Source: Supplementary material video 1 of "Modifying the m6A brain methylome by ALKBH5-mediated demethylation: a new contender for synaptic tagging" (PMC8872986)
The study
The authors use microscopy of differentiated human neuronal cell lines, with other methods, to ask where RNAs carrying the m6A modification, and the proteins that bind or remove it, are found at synapses before and after stimulation.

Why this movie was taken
It is a control for the stimulation method. Live TE671 cells (described by the authors as a cerebellar medulloblastoma line), differentiated towards a neuronal state with dibutyryl-cAMP, were loaded with the calcium indicator Fluo4-AM (green, brighter when calcium rises) and given KCl (30 mM in the methods) to depolarise the membrane. Single panel, LSM710 confocal microscope, 40x water objective, 488 nm excitation. The printed clock runs from 00.00000 to 02:56.082, apparently minutes and seconds, although the legend says 90 seconds; the lower number (208 to 297) is not explained and may be a frame counter. The moment of KCl addition is not marked, and there is no scale bar.

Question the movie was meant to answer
Does intracellular calcium change in these cells when KCl is applied, and if so, when and in which cells?

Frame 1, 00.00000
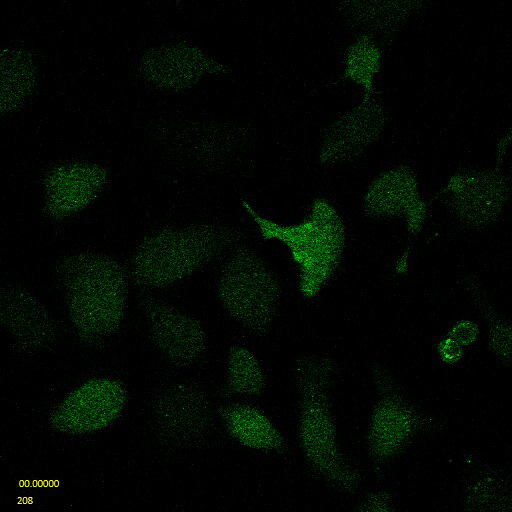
These TE671 cells, pushed towards a neuronal state with dibutyryl-cAMP, hold cytosolic calcium at roughly 100 nM, as is typical of resting cells, against millimolar calcium outside. Pumps and exchangers in the plasma membrane and ER maintain that gradient. Raising external KCl shrinks the potassium gradient and depolarises the membrane. If the cells have functional voltage-gated calcium channels, calcium should then enter, perhaps amplified by ER release, and Fluo-4 will brighten as it binds it. Whether this line responds so is the question; other work has identified TE671 stocks as rhabdomyosarcoma, so neuronal channels cannot be assumed.

Most cells now look to be at low calcium, with dim, diffuse Fluo-4 through their bodies and no flash or wave to be judged from one frame. Several extend short tapering processes, consistent with partial differentiation, while others remain oval. One branched cell is much brighter than its neighbours, but Fluo-4 is not ratiometric, so this could be higher resting calcium, more dye or a thicker cell. The small paired round bodies with bright rims and patches are probably rounded, unhealthy cells or fragments with compartmentalised dye. Because KCl addition is unmarked, I treat this as a provisional baseline; each cell must be compared with itself.

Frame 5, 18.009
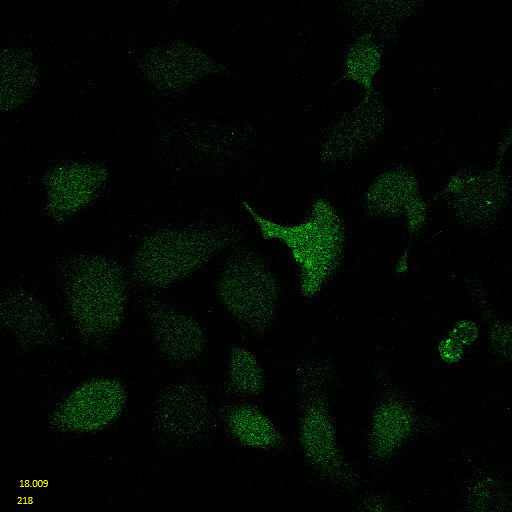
The cells are holding cytosolic calcium steady, with entry and leak apparently balanced by pumping and no clear sign yet of a depolarisation response. Fluo-4 in most cells stays within a few per cent of its starting level for 18 seconds, and no flash or wave appears in the cell bodies or processes. At 18 seconds several cells in the lower half sit roughly a tenth above the preceding frames, which could be the first trace of a rise but is too small to call. In excitable cells, opening voltage-gated calcium channels with KCl usually raises Fluo-4 within seconds, so either the KCl has not reached these cells or they lack enough channels to respond.

The steady signal also shows that the imaging light bleaches the dye very little over this time, which matters for reading any later fall.

The bright branched cell stays bright, which argues against its having been caught in a brief calcium spike; heavier dye loading, greater thickness or a sustained higher resting calcium all remain possible. The paired round bodies keep their uneven, patchy dye, with small rearrangements that fit compartmentalised dye better than a cytosolic calcium signal. The baseline reading holds.

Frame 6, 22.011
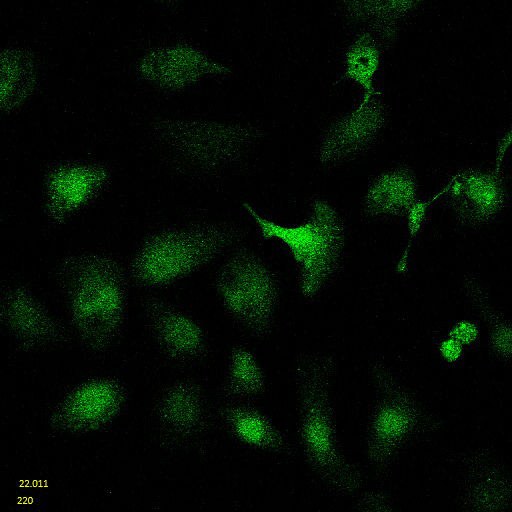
The cells begin a near-synchronous rise in Fluo-4, probably a real calcium rise, although the optical section shifts in the same four seconds. Nearly every cell body across the field brightens, typically to almost twice its starting level and in some to two and a half times, as expected if a bath-applied depolarisation opened calcium channels in many cells together.

The pattern is not purely a calcium pattern, though. The bright branched cell brightens by half at its centre while its broad outer lobe dims by about a quarter, a thin process joining two cells becomes sharp, and a dye-excluding hole, perhaps a vacuole, appears in a small process-bearing cell. Cells cannot build such structures this fast, so the focal plane has probably moved, perhaps because fluid was added; the outlines do not shift sideways. The move makes thick centres look brighter, so it inflates the size of the rise by an unknown amount.

The central signal could be nuclear or perinuclear calcium, or just thicker cytoplasm in this plane. The paired round bodies double in brightness and now look evenly filled. If they are dying cells, that would be mostly the new section passing through their middles; if they are alive, they could be responding too. A further rise in this plane would favour calcium.

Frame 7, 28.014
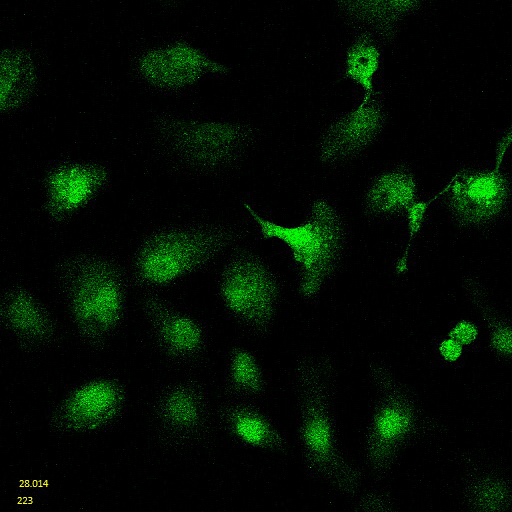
The cells carry their calcium rise further, and now they do so in a nearly unchanged optical section. Every cell body gains Fluo-4 over these six seconds, typically by about a quarter, and most are at or close to the level of a plateau or peak. The dye-free hole in the vacuolated cell keeps the same contrast and the thin process beside the strongest responder stays sharp, so this is the same-plane rise I asked for, and it makes calcium the better explanation for at least this part.

The strongest response is in the rounded cell at the end of the thin process. Its compact oval centre, probably the nucleus, doubles in brightness, and the dimmer cytoplasm around it rises almost as much in proportion. Centre and cytoplasm rising together fit one calcium signal shared by both, since calcium passes freely through nuclear pores; in HeLa cells nuclear calcium mirrors the cytosol in size and timing (PMC8467696). The centre may simply be thicker or hold more usable dye.

The bright branched cell and the paired round bodies gain least, which argues against a global brightness change. The shared timing suits KCl-driven entry, with ER release as a possible amplifier, better than spontaneous activity in separate cells; the uneven size could reflect differing channel numbers.

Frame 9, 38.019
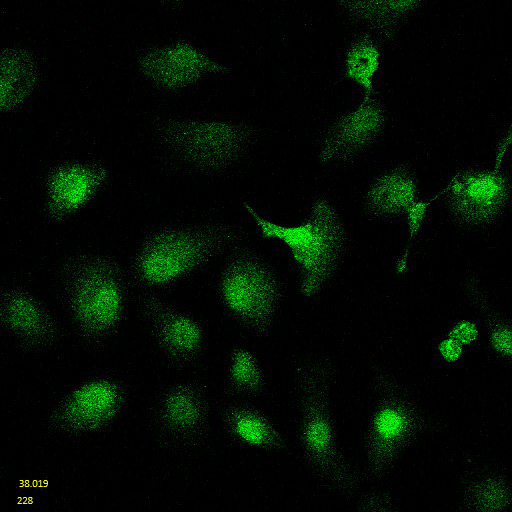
The cells reach the top of a shared calcium response and most begin to recover. Eighteen of the 21 cell bodies followed (leaving aside the branched cell and paired bodies) peak at 28 to 32 seconds, and at 38 seconds most of these have already given back about a tenth to a quarter of their rise, as expected once pumps and exchangers in the plasma membrane and ER outrun entry. The strongest responder, at the end of the thin process, is among those falling.

Three cells lag. The cell nearest the lower edge with a broad, faint skirt climbs by a further quarter in its compact round centre, probably the nucleus, and two dim cells at the same side of the field also rise until about 38 seconds. Their delay of six to ten seconds could mean that KCl reached them later, that they depolarise more slowly, or that stored calcium is being released. The order is therefore a shared onset with a few late peaks, rather than cells firing one by one, and this fits a common stimulus better than spontaneous activity.

The vacuolated cell's hole stays clear, so the section is broadly the same, but the thin process fades, so slight drift may add to the falls.

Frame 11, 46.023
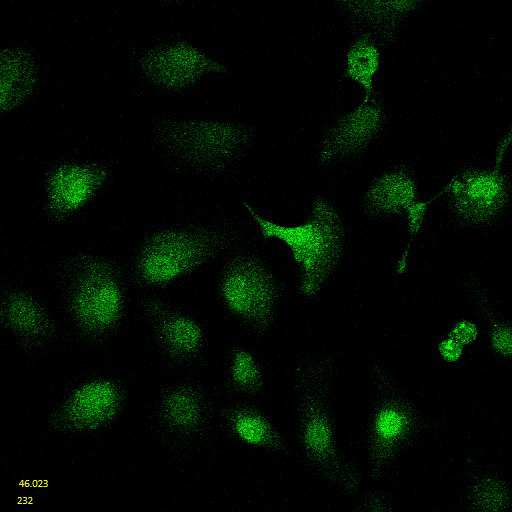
The cells are now recovering together: every cell body loses Fluo-4 over these eight seconds, and the typical cell is down to about seven tenths of its rise. The strongest responder, beside the thin process, drops by about a fifth in its probably nuclear centre, consistent with pumps and exchangers lowering calcium as entry slackens. The late responder, near the lower edge, falls least, by only about 7 per cent at its centre, having peaked last.

Bleaching is a poor explanation, because the same cells lost only a few per cent of their signal over the first 18 seconds under the same illumination. Slight focal drift may contribute, since the bright branched cell's centre also fades a little and the vacuolated cell's hole is somewhat less dark, yet the hole and thin process remain visible and the section is broadly unchanged.

A rise lasting this long does not resemble a sub-second spike. It would suit a depolarisation that persists while some calcium channels inactivate and clearance catches up, but the frames do not report channel state.

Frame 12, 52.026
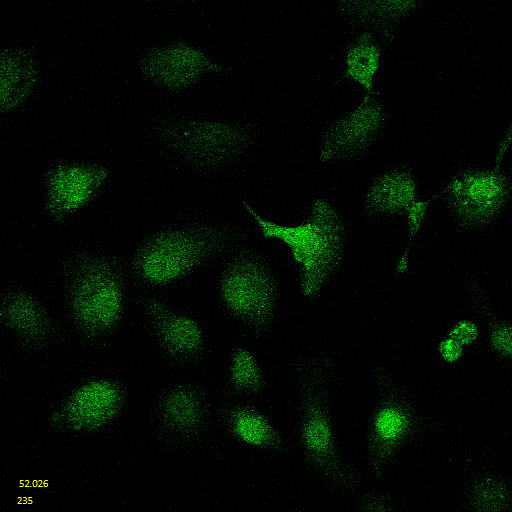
The cells continue their shared recovery over these six seconds. Nearly all cell bodies lose about another tenth of their Fluo-4, and the typical cell has now given back over two fifths of its rise, with no wave or order from cell to cell. A loss this general, in cells that all rose together at 22 to 32 seconds, fits calcium being cleared after one stimulus. Bleaching is unlikely to be large, since the flat first 18 seconds allow little of it.

The bright branched cell does not fall with them: its average holds, close to where it began the recording. That makes a general loss of dye or of illumination unlikely, although its outer lobe brightens slightly while its centre stays level, so a little focal change continues.

The late responder, near the lower edge, loses only slightly and remains the brightest centre in the field, so its clearance lags as its peak did. The strongest early responder, by the thin process, drops a little further. No cell launches a new rise.

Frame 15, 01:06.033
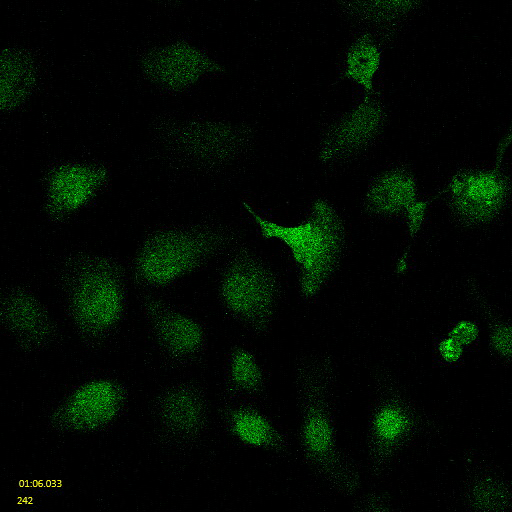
The late responder, near the lower edge, now clears its calcium quickly, losing over a quarter of its probably nuclear centre's Fluo-4 in these 14 seconds without changing shape. It is catching up with the other cell bodies, all of which fall again. The typical cell has passed the halfway point: half of its rise is gone about half a minute after its peak. Pumps and exchangers can restore calcium within seconds in many cells, so a recovery this slow suggests that some entry or release persists while clearance gains.

The strongest responder, by the thin process, is an exception. Its centre barely changes over this interval, so its calcium may be held up by continued entry or release, or its dye may be compartmentalised.

The bright branched cell also stays level, so uniform bleaching fits poorly. The thin process and vacuolated cell remain recognisable; slight focal drift could affect cells of different height unequally, but it would have to dim almost all of them. No cell starts a new rise.

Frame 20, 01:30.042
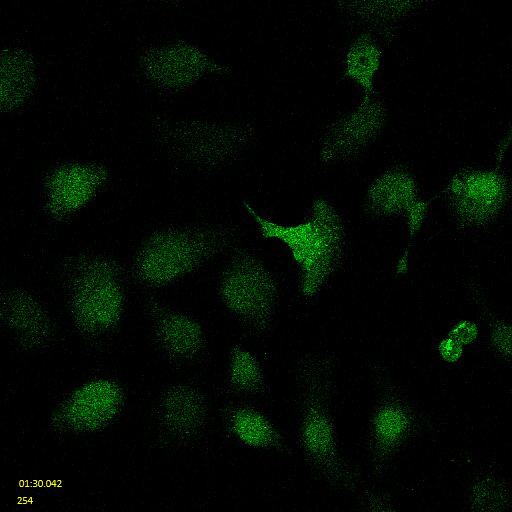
The cells keep recovering, now more slowly, with less than a third of the typical cell's rise remaining after these 24 seconds. All the cell bodies dim, so this is the tail of a field-wide response rather than a change in one cell. The late responder, near the lower edge, again loses about a quarter of its probably nuclear centre's signal and now stands out less from its cytoplasm, as expected if pumps and exchangers are still bringing calcium towards rest.

The strongest responder, by the thin process, declines only slightly and still keeps about half its rise, so clearance differs between cells. The bright branched cell is level and close to its starting brightness, which leaves little room for bleaching.

If the stimulus is KCl and it is still in the bath, the membrane should still be depolarised, and the continuing fall would mean that channels have inactivated or that clearance outpaces entry. In cultured neurons, by contrast, elevated KCl is reported to keep calcium raised for as long as it is present (PMC7711227), so this line either behaves differently or its KCl has been diluted. The thin process and vacuole remain recognisable, arguing against a large focus shift.

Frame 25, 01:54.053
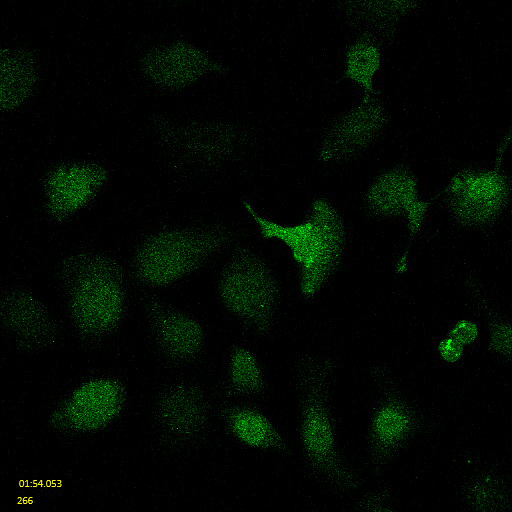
The cells approach rest, with no flash, wave or new rise in any cell body or process over these 24 seconds. Fluo-4 still slips in nearly all of them, and the typical cell keeps only about a fifth of its earlier rise. The late responder's probably nuclear centre fades along with its neighbours, as calcium clearance nears its end. The strongest responder, by the thin process, still holds about two fifths of its rise and is now the slowest to recover.

The decline flattens as cells near their starting brightness, which is how clearance behaves when it approaches a resting balance of entry and pumping; bleaching would have no reason to stop there. A focal plane creeping back towards its first position would flatten in the same way. The vacuolated cell's dye-free hole is less distinct by the end and the branched cell's outer lobe is a little brighter, so some of the fall is probably optical.

The aftermath of a depolarisation, with channels inactivated and pumps restoring calcium, fits this plateau better than a stimulus that has yet to arrive.

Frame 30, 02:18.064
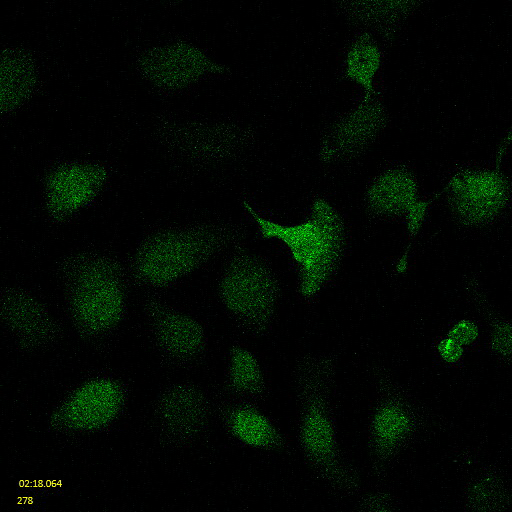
The cells remain in the quiet tail of their recovery for these 24 seconds, with no new rise, wave or flash in any cell body or process. The typical cell loses only about 4 per cent and still sits slightly above its starting brightness, so calcium is close to a resting balance of entry and removal.

The strongest responder, by the thin process, changes most: its brighter centre, probably the nucleus, fades by about a seventh while the cytoplasm around it holds. A centre that dims towards the cytoplasm would fit slow clearance from the nucleus, but in most cells calcium evens out across the nuclear envelope far faster than this, so a small focal change or slow loss of dye from that region is at least as likely. The late responder dims by about a tenth and is now little above where it began.

The vacuolated cell's hole stays faint but recognisable, so the section changes little. The shared rise at 22 to 32 seconds remains the only candidate response to KCl, and no second one follows.

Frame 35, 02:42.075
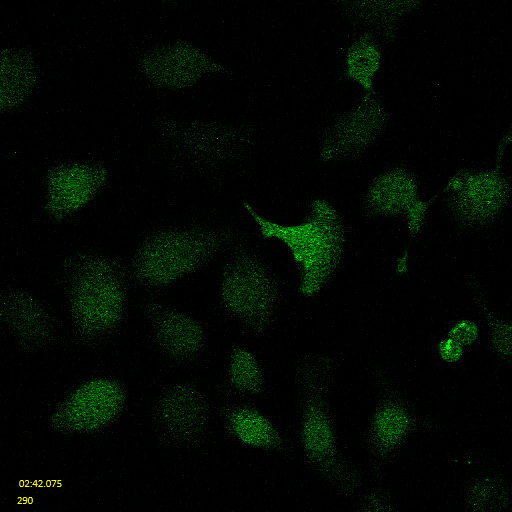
The cells stay at a quiet plateau, with calcium entry, release and clearance nearly balanced. No cell body or process shows a new rise, spike or wave over these 24 seconds, although a brief spike could fall between samples. Most cell bodies lose only about 3 per cent and sit close to, or slightly above, their starting brightness.

The strongest responder is the exception. Its probably nuclear centre loses about a third of its Fluo-4 and stands out much less, and its cytoplasm dims by about a quarter as well. It is completing, late, the recovery that the other cells made earlier, which suggests slower clearance or longer-lasting entry in this cell.

A small rounded knob where the thin process meets that cell is clearer by the end. It probably reflects a slight focal change or the fading of the bright cell behind it rather than local calcium entry. The paired round bodies keep bright patches near their contact, again suggesting compartmentalised dye.

If the lower number counts frames, recording began well before this clip, so an earlier stimulus cannot be excluded; the flat first 18 seconds and the shared rise after them make a stimulus within the clip more likely.

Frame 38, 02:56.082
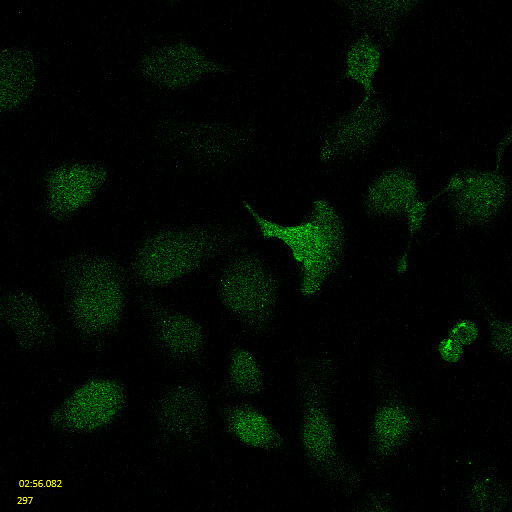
The cells end the recording at the same quiet plateau, with no new calcium rise, spike or wave in these 14 seconds. The typical cell is about a fifth above its starting brightness, having given back nearly nine tenths of its rise, and the bright branched cell and the late responder are back at their starting levels. The strongest responder, by the thin process, dims a little more and its probably nuclear centre stands out only weakly; it remains the cell furthest above its own baseline. The thin process stays traceable. The paired round bodies keep their patches, probably compartmentalised dye, and are still brighter than at the start.

For the question posed, the candidate KCl response is one shared event: nearly all cells rise from 22 seconds, most peak by 32 and a few by 38, and recovery takes one to two minutes. Depolarisation-driven entry followed by clearance would explain it. A focal shift coincided with the onset, so its true size is uncertain, and with the addition unmarked the cause is inferred from timing.

The lower number advances about once every two seconds, so the clip spans nearly three minutes and the legend's 90 seconds does not describe it.

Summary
These cells keep cytosolic calcium low with pumps and exchangers. KCl depolarises the membrane and, if voltage-gated calcium channels are present, should let calcium enter and brighten Fluo-4. From 0 to 18 s the signal was nearly flat, with at most a faint rise in some lower cells at 18 s. By 22 s nearly every cell body had brightened, typically almost twofold. All rose further by 28 s, in a nearly unchanged section. Most peaked at 28 to 32 s, at about 2.4 times baseline and up to 4.4 times in the cell at the end of the thin process; three cells, including one near the lower edge, peaked by about 38 s. All then declined together, losing half their rise in about half a minute, and by 2:56 the typical cell was about a fifth above its start. Between 18 and 22 s the optical section also changed: a dye-free hole sharpened in one cell and the branched cell's outer lobe dimmed while its centre brightened. Bleaching explains little, because the first 18 s were flat and the branched cell ended where it began. Calcium clearance, with the focal plane partly drifting back, fits the decline better.

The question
Largely yes. Fluo-4 rises and falls in nearly all cells as one shared event, starting between 18 and 22 s. The branched cell changes little on average (about a sixth, mostly a redistribution). The paired round bodies double and then fade, but they are probably unhealthy and strongly affected by the section, so they cannot be counted. A transient calcium rise is probable, because all cells kept rising after the section had settled. Its size is uncertain, since focus shifted at the onset. The near-synchrony fits bath-applied KCl, but KCl as the cause cannot be established: its addition is unmarked and no vehicle-only recording is shown. The companion NMDA movie does not fill that gap, as it shows no flat baseline followed by a step.

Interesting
First, the rise was brightest in compact centres, probably nuclei. Nuclear calcium could link depolarisation to transcription, but in the strongest cell centre and cytoplasm rose almost in proportion once the section had settled, and in HeLa cells nuclear calcium mirrors the cytosol (PMC8467696). Thicker centres and focus may therefore explain the pattern. A nuclear stain, z-stacks and nucleus-targeted GCaMP would test it.

Second, the route of entry is open. Undifferentiated TE671 cells, now classed as rhabdomyosarcoma, have voltage-sensitive currents fully blocked by tetrodotoxin, implying sodium rather than calcium channels (PMC9325523). Differentiation may have added calcium channels, or sodium entry, ER release or a response to fluid movement could contribute. The decline also contrasts with cultured neurons, where elevated KCl keeps calcium raised (PMC7711227). Timed KCl with a vehicle control, nifedipine, tetrodotoxin, calcium-free medium or thapsigargin would separate these.

Third, cells recovered at different speeds: most halved their rise within about 35 s of the peak, but the strongest responder took about 76 s. This could reflect pump or channel numbers, or dye held in compartments. A thin process with swellings appears to join that cell to a neighbour that only doubled. It could be a neurite, a leftover division bridge or a nanotube, and joining is uncertain in one plane. Membrane labelling in 3D, dye transfer and local stimulation would show whether calcium signals cross it.

